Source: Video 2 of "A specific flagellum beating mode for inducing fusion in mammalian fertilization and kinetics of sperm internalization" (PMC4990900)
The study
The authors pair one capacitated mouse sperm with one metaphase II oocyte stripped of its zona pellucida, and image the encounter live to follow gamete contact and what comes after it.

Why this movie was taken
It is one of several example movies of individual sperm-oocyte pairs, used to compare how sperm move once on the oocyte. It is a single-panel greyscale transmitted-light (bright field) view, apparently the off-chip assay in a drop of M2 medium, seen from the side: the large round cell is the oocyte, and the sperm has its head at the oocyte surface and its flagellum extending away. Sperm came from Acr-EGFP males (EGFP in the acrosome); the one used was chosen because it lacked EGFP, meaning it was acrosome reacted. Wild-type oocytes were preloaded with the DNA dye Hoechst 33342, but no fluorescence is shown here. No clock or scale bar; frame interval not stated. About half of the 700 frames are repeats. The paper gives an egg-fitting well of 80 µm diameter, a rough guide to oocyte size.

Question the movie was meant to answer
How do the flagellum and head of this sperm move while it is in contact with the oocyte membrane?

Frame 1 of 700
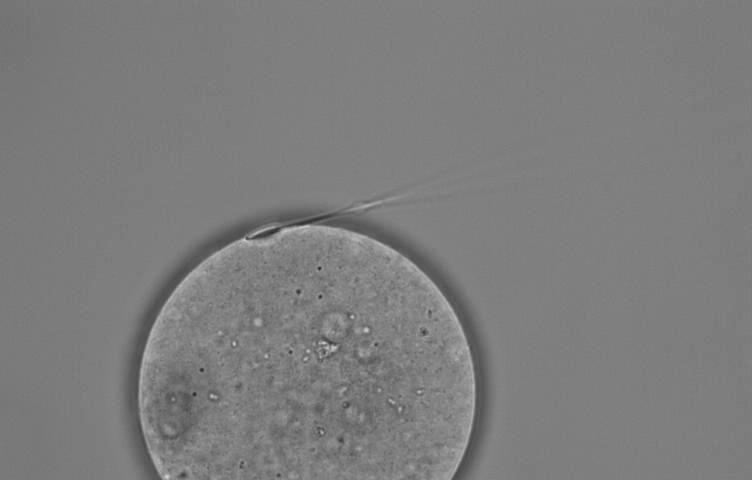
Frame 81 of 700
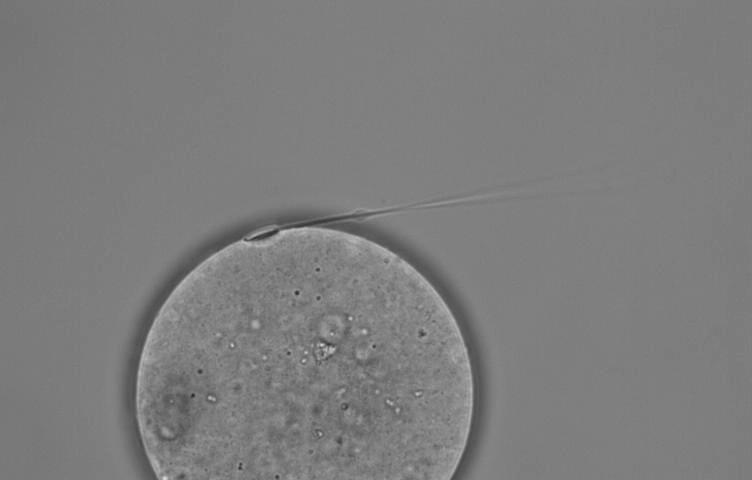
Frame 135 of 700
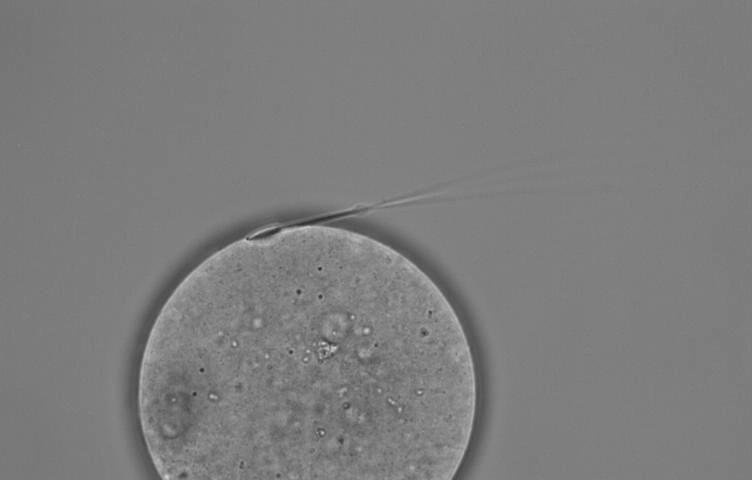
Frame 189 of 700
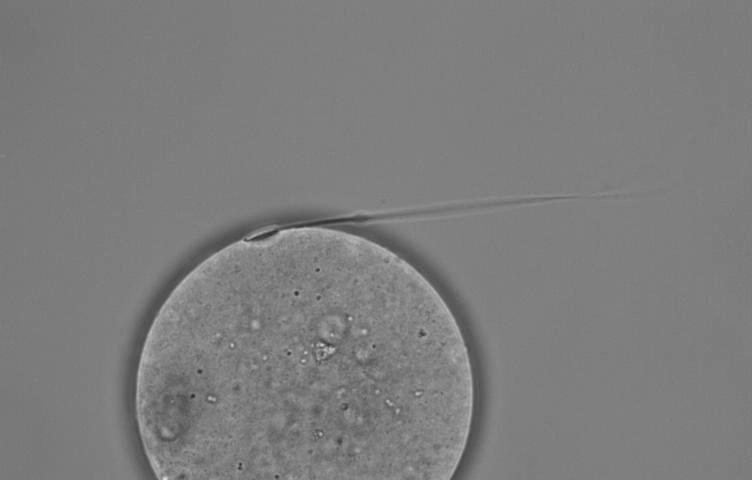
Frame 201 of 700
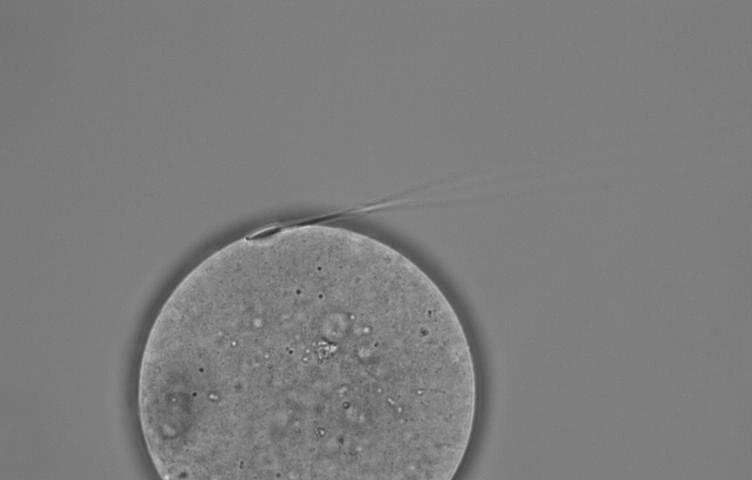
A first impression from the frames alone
The held flagellum switches back and forth between two beat postures. Seen: a wide fan with a raised midpiece (1, 200, 331, 373, 699) alternates with a lowered, nearly straight midpiece and mainly distal side motion (160, 189, 320, 577, 605), about twenty times at irregular intervals, with partial lowerings at about 305 and 439. Lowered visits can last many frames, so they are not one blurred stroke. Inference: this could be slow switching of beat asymmetry (dynein or calcium control), a turning beat plane, or beating between the actual beat rate and the camera rate. The background does not explain it.

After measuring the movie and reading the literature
Held sperm tail's posture shifts nudge the egg
In one movie of one mouse sperm stuck to an egg, the tail goes back and forth at irregular intervals between a wide raised beat and a straighter lowered one, and the lowerings go with small reversible shifts of the egg; the cause is untested, and the paper describes this sperm only as beating with low amplitude.

What could decide the cause cannot be run here: there is no clock, no 3D view and no calcium signal. What follows rests on one sperm.

The tail takes up two recurring postures while the head stays attached. In one, the midpiece is raised and the rest blurs into a wide fan. In the other it is lower, straighter and visible farther out. In the egg's frame the tail just beyond the midpiece falls from 12.4° to 8.9°, but intermediates bridge the two and the angle is hardly bimodal; distal contrast is high in only 54% of lowered frames, against none of the raised.

The egg moves too, which the first reader did not note. It shifts reversibly by about 2-3 pixels, near half a micrometre, along one axis, in 14 episodes before frame 460 and 5 after it. Shift and tail are locked at zero lag: -0.77 with angle, +0.74 with contrast, far outside time-shifted controls. That the tail pushes the egg is inferred. The head patch moves about one pixel relative to the egg, so a rigid shared push is not shown.

One constant beat seen through a slow camera is unlikely: intervals vary (CV 0.36), and the egg is equally sharp in both states although a 2.3-pixel synthetic blur is readily seen. Short exposures could still permit it. Flow and stage drift fit poorly, since the tail changes shape in the egg's frame. Slow change of mean bend or of beat plane remains, and one projection cannot separate them.

Video 3, one fertilizing-type sperm, alternates in the same way but regularly, every 5.5 unique frames, with the egg in step; its first posture index was weak and a second was used. The irregular timing is seen in Video 2 alone. Videos 1 and 5 are too sparse.

The paper shows Video 2 as low-amplitude oscillation, 5° and 3.2 beats/s, with an immobile head (Fig. 2; supplement). It gives group means, not postures or egg coupling. If Video 3's alternation is its 1.8/s beat, Video 2 would run near 0.5/s, which disagrees with its group rate unless frame rates differ. Nearest known switching is in human sperm with calcium spikes about once a minute, slow drift in tethered human sperm, and episodic rolling in mouse. What is left as new is irregular posture timing and locked egg shifts in one sperm: a modest new case of a known kind.

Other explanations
1) Change in mean bend or asymmetry (about 45%). For: 3.5° shift in proximal angle with egg shift. Against: no direct curvature measure; angle is a projection.
2) Turning or rocking beat plane, or abortive rolling (about 30%). For: fan width changes; mouse sperm make abortive rolls (PMC4354980). Against: tethering prevented full rolling there, and irregular plateaus do not suit steady rotation. Not excluded by a 2D view.
3) Temporal aliasing of one constant planar beat (about 12%). For: frame interval and exposure unknown; tail blurs within frames. Against: CV 0.36 of intervals, held postures, no egg blur. Short exposures could still permit it; the blur test does not exclude that.
4) External flow, stage or pipette disturbance (about 8%). For: the egg moves and nothing fixed to the dish was tracked. Against: tail angle changes in the egg frame; egg rotation is undetectable (0.05° v 0.02°); flow pushing the egg left and down should not straighten a tail pointing right (inference).
5) Focus change (about 5%). Real at 481-560, but the alternation is clear before 460 with equal granule sharpness.

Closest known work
Nearest: PMC4990900 (source, opened). Same sperm, same low-amplitude perpendicular oscillation. Left as new: irregular posture timing and egg shift locked to it, in one sperm.
PMC12894720 (opened, passages): vigorous, weak or erratic beating of mouse sperm on the oolemma and push-up head movements; no two-posture alternation in one weak sperm in the passages read.
PMC8812456 (opened, passages): human sperm switch behaviour with calcium spikes about once a minute; cites Harper 2004 on cyclical transitions in flagellar beating (not opened). Same kind of switching; other species and, on the inferred frame rate, far slower.
PMC5680276 (opened, passages): tethered human sperm whose rotation speed and second harmonic vary slowly; not on an egg.
PMC4354980 (opened, passages): mouse sperm, episodic and abortive rolling; tethering prevents rolling.
PMC8159377 (opened, passages): tethered mouse sperm, asymmetric mean shape; mode switching not described in the passages read.
PMC7616081 (abstract only): recurrent interbeat intervals in Chlamydomonas.

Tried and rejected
Angle measurements in checks used a wrong neck origin on the egg rim and are discarded; the A2 correlation of -0.92 is circular. The head patch of checks was egg interior, discarded. Rim circle fit failed. The midpiece ridge angle of a check locks on the search edge, and even so goes the opposite way (5.5° raised v 7.7° lowered); unreliable, so a lowered midpiece rests on images and on the point beyond it. The bright-ridge test of a check compared equal medians (261 v 261) on the wrong rows. Single-column centroids at x=390-405 were uncorrelated with egg shift (r about 0.13) because they were noisy and not in the egg frame. Head sliding of about 1 px is not claimed. No further call was spent after the first hand-in, to stay within the 40-call limit; classing frames by tail instead of by egg shift remains undone.

